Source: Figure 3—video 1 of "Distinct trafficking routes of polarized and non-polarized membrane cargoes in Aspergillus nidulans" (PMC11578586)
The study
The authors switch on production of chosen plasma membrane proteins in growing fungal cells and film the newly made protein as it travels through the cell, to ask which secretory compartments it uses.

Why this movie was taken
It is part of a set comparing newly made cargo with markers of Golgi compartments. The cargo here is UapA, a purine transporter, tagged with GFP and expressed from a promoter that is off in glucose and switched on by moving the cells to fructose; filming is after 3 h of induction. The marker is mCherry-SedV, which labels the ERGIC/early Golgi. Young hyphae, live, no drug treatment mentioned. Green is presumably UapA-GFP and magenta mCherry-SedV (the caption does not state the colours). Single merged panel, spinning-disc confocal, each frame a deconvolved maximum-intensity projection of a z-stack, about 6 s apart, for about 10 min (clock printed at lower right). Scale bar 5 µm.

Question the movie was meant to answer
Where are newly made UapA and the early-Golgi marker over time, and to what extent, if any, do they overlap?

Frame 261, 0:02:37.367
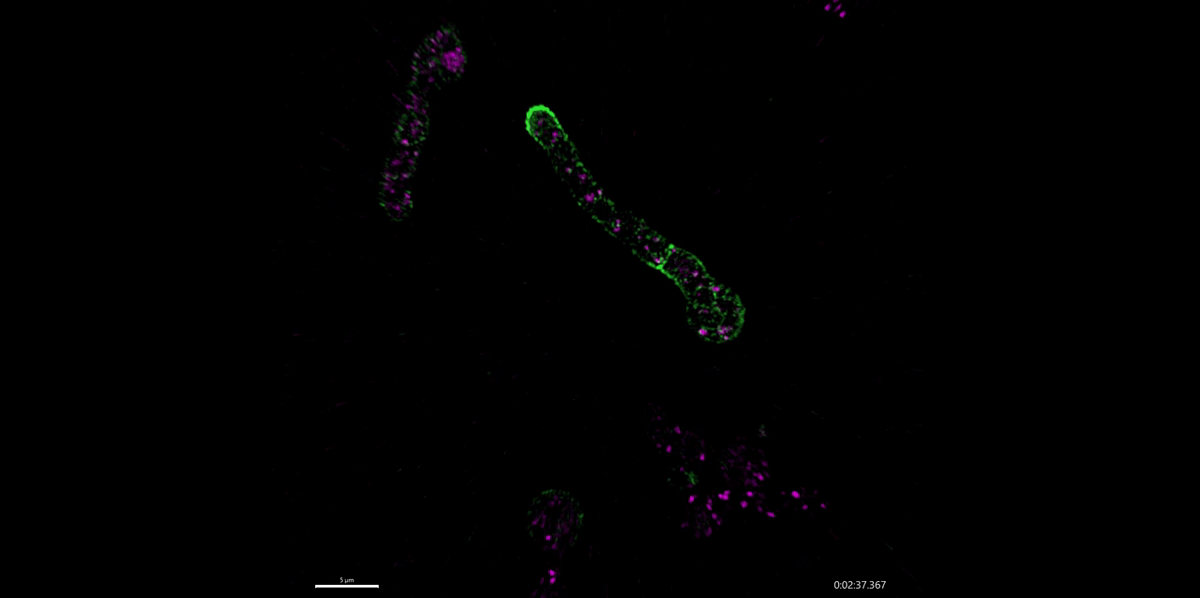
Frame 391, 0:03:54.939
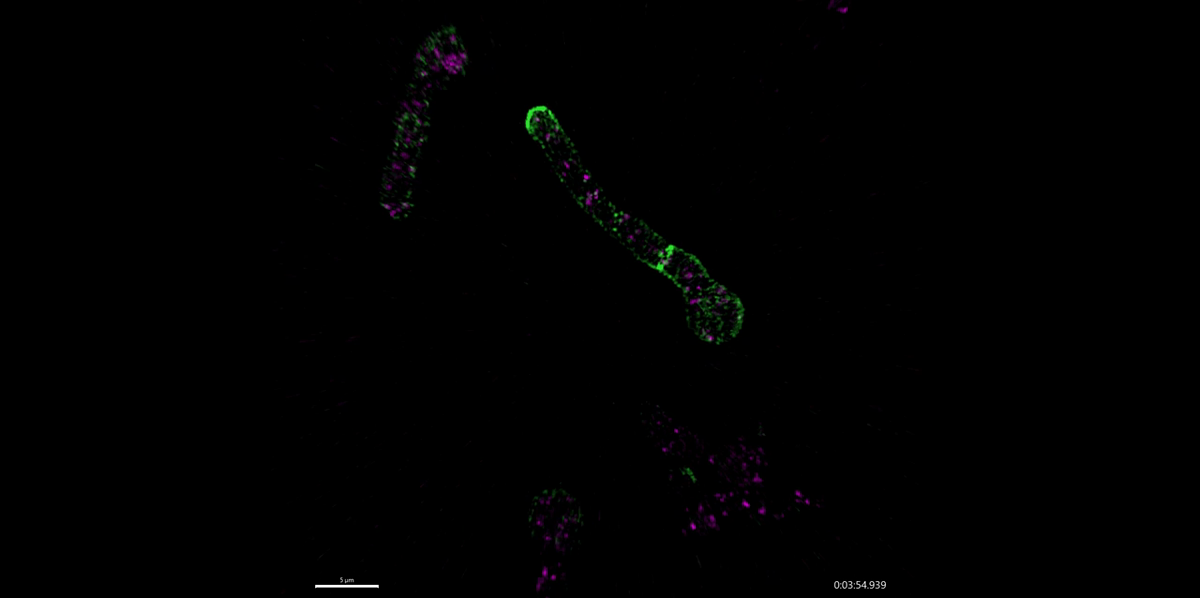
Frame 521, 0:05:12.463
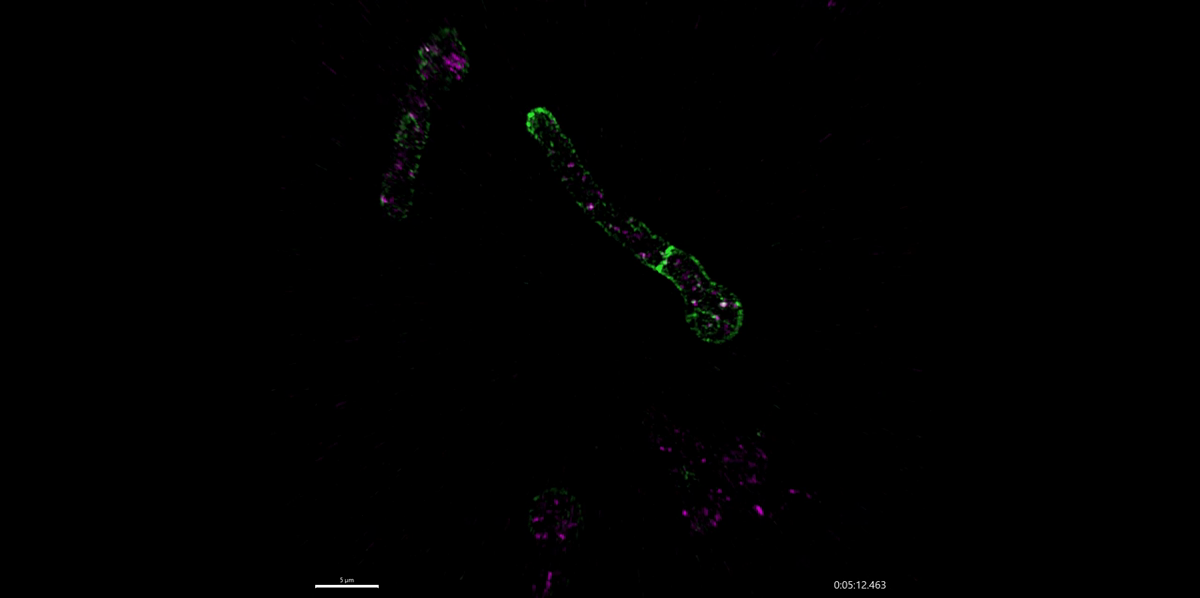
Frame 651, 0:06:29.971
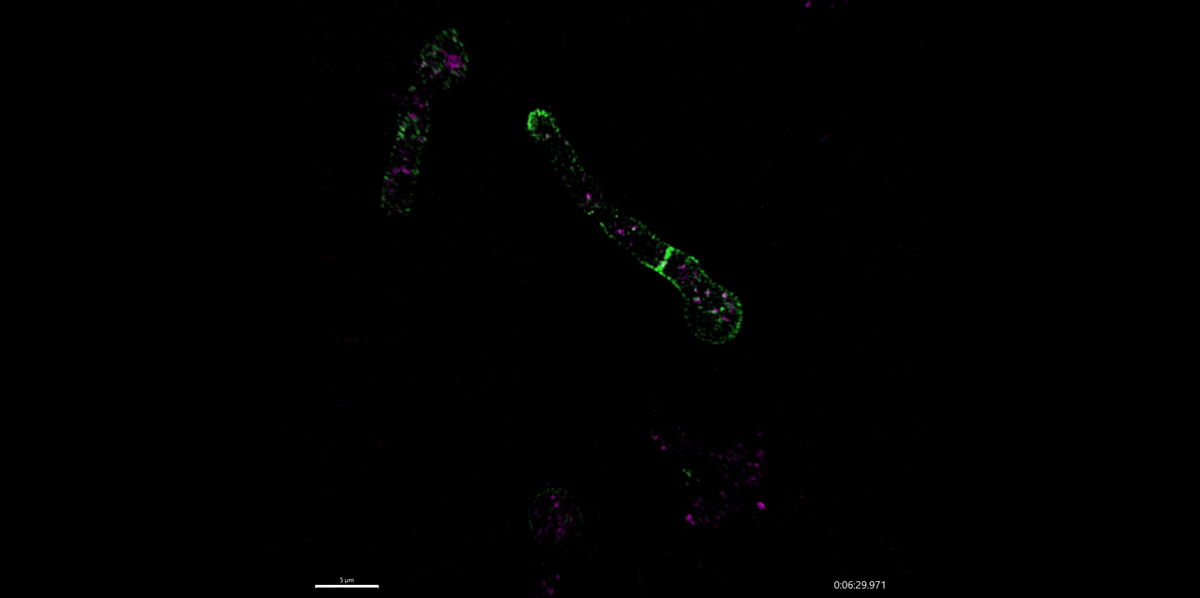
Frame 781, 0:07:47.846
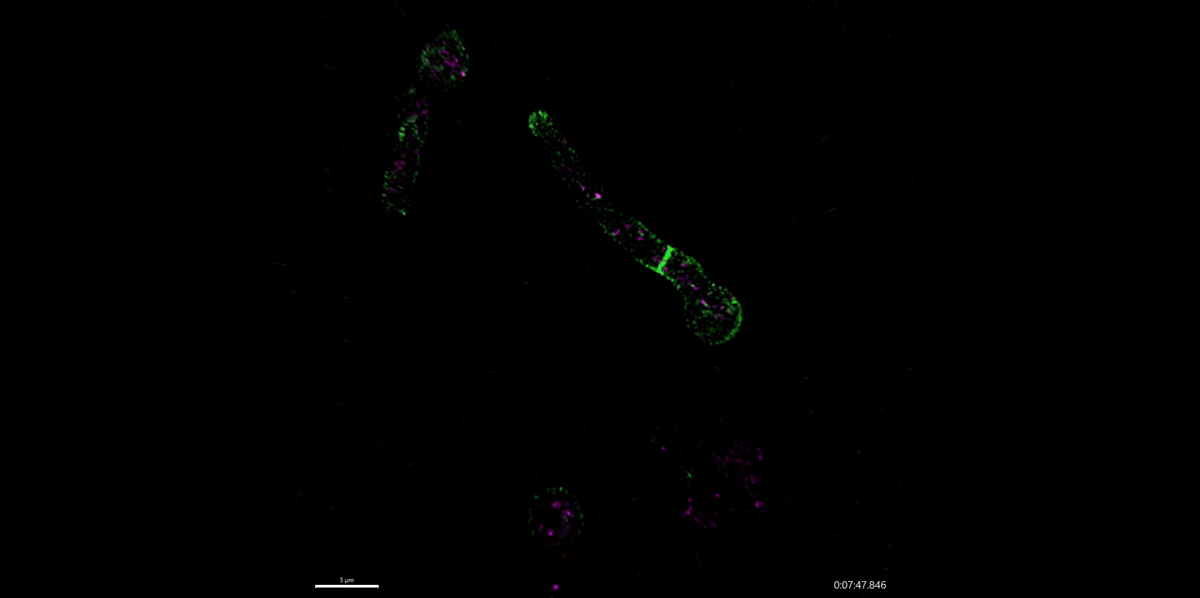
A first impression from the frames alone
One mid-tube locale holds SedV in nearly every sampled frame for about 8 min. Seen in frames: from about 1:55 to 9:54 nearly every sampled frame shows one or two SedV bodies within roughly 1 µm of the same mid-tube point, while SedV elsewhere in the tube rearranges within about 40 s. The earlier notes follow this site only in shorter intervals. UapA appears on or beside it, then fades, several times (about 2:31, 3:25, 5:36, 8:11). Established knowledge: fungal Golgi cisternae mature and turn over, typically within minutes or less, so one cisterna is not expected to last this long. Inference: the place may be fixed while the cisternae are replaced, as at an ER exit hub, a gap between nuclei or a cytoskeletal anchor. The sheets sample only about every 18 s and the bodies cannot be followed individually, so one long-lived body or repeated chance visits remain possible.

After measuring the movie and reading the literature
Early Golgi lingers at one spot in one cell
In one young fungal cell, early-Golgi bodies occupy the same short stretch of the tube for about eight minutes, next to a round gap that is probably a nucleus, but a second ringed gap in a neighbouring cell shows no such lingering, so why they stay there is untested.

The test that a nucleus holds the Golgi here failed to repeat in the one further ringed cell, and no nuclear or ER-exit marker was filmed. What follows concerns one hypha.

Fungal early-Golgi bodies usually change within minutes, so a place holding SedV for eight minutes deserves a check. The place is real. After registration, a kymograph shows a nearly unbroken SedV stripe about 7.9 µm from the apex from 1.5 to 9.7 min. A body is there in 95% of time points after 1:55; rotating each frame's spots along the tube never exceeded 80% at any position, and three fixed thresholds agree over that interval. One shorter window at the loosest threshold is uninformative because the null saturates.

The site is the strongest but not unique. A stretch near 11 µm reaches 95-96% with the first detector and 78-88% with stricter ones, still above chance. A zone near 4.7 µm is also busy until six minutes, then dims with the whole distal tube, probably through focus loss. SedV elsewhere is slow too, against the first reader's account.

Between the two strong zones lies a round SedV-free void about 2 µm across with a UapA-GFP outline, probably a nucleus. Golgi is known to be absent from nuclear regions. Exclusion alone is not enough: with voids removed from the shuffle, both flanks remain above chance. But this holds fully at one of three ringed voids. The second void, at 3.3 µm, is flanked weakly and early; the third, the clear ring in the upper-left cell, has no robust persistent flank and is not SedV-free inside. Tilt and projection may blur that cell, yet it counts against a general rule.

Persistence belongs to the place more than demonstrably to one body: up to four bodies at once, 13 tracks of 18-132 s, and a weak interval near seven minutes. Replacement, fusion and broken tracks cannot be separated at six seconds. Green at these SedV spots exceeds the same places at other times and is not crosstalk, fitting the reader's note of repeated UapA visits; the paper mentions overlap lasting about 6 s.

In the other SedV movie, one of two cells keeps a zone above chance in both analyses, without a ring; the late-Golgi movie has none. The paper's passages and the figures I opened report no SedV dwell. I judge this most likely slow Golgi bodies crowding beside a nucleus; a hub or anchor is untested.

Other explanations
1. Slow, clustered bodies that happen to sit there, with no role for the nucleus (about 20%). For: SedV is slow elsewhere too; the neighbouring ring does not show it. Against: both flanks of the same void stand out in the main hypha.
2. ER-exit hub or cytoskeletal anchor at the nuclear flank (about 15%). For: above the void-excluded null; tipward side strongest at strict thresholds; UapA raised at the spots. Against: the other flank is also raised; 0 of 1 other cell's ring; no COPII, ER or microtubule marker. Needs two-marker imaging and bleaching, impossible with these files.
3. One long-lived body (about 8%). Two tracks of 108-132 s; otherwise several bodies and a weak gap. Broken tracks at 6 s cannot be excluded.
4. Chance visits (about 2%): rejected by shuffles, except the uninformative low-threshold case.
5. Focus effect: contributes to the look of uniqueness. GFP at 2-5 µm falls from 16 to 1.7, at 10-14 µm only from 10 to 8; loss of the 4.7 µm zone after 5.5 min is not interpretable. It does not make the 7.9 µm zone.
6. Extra SedV from a separate gpdA-mini mCherry-SedV construct may alter body behaviour; untested.

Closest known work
Nearest: PMC5880334 (passages opened), A. nidulans Golgi: nuclear regions are 'empty', devoid of Golgi cisternae. Same: SedV-free void. Left as new: an 8-min occupied zone beside such a void, in one hypha.
PMC3691152 (passages opened): reports that early and late Golgi predominate ahead of the leading nucleus and nuclear envelopes label faintly with Sec63. Differs: a population distribution; here the zone lies behind another void nearer the tip.
PMC10275640 (passages opened): Uso1 puncta recur, residence about 60 s, short-distance movements. Differs: transient tether, not SedV; no nuclear flank.
PMC10950332 (passages opened): yeast early-Golgi puncta live a few minutes. Differs: organism, no fixed place.
PMC9021693 (passages opened): PmaA/SedV co-localisation only. PMC6946167: nothing relevant in passages.
PMC7322076 (not opened; abstract only): plant Golgi stacks capture ER exit sites.

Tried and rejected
Rapid rearrangement elsewhere (rejected). A single lasting body (not supported). GFP/mCherry crosstalk. Stage drift. 'Both flanks of every nucleus' (rejected as a general claim: 1 of 3 voids fully). Clear rings beside the zones in Fig 3-video 3 (not found). The first detector inflates counts late in the bleached second cell (13.3 against 9.5 spots per frame), so fixed thresholds were used there. Movement of the zone with the void could not be tested: the void hardly moves.

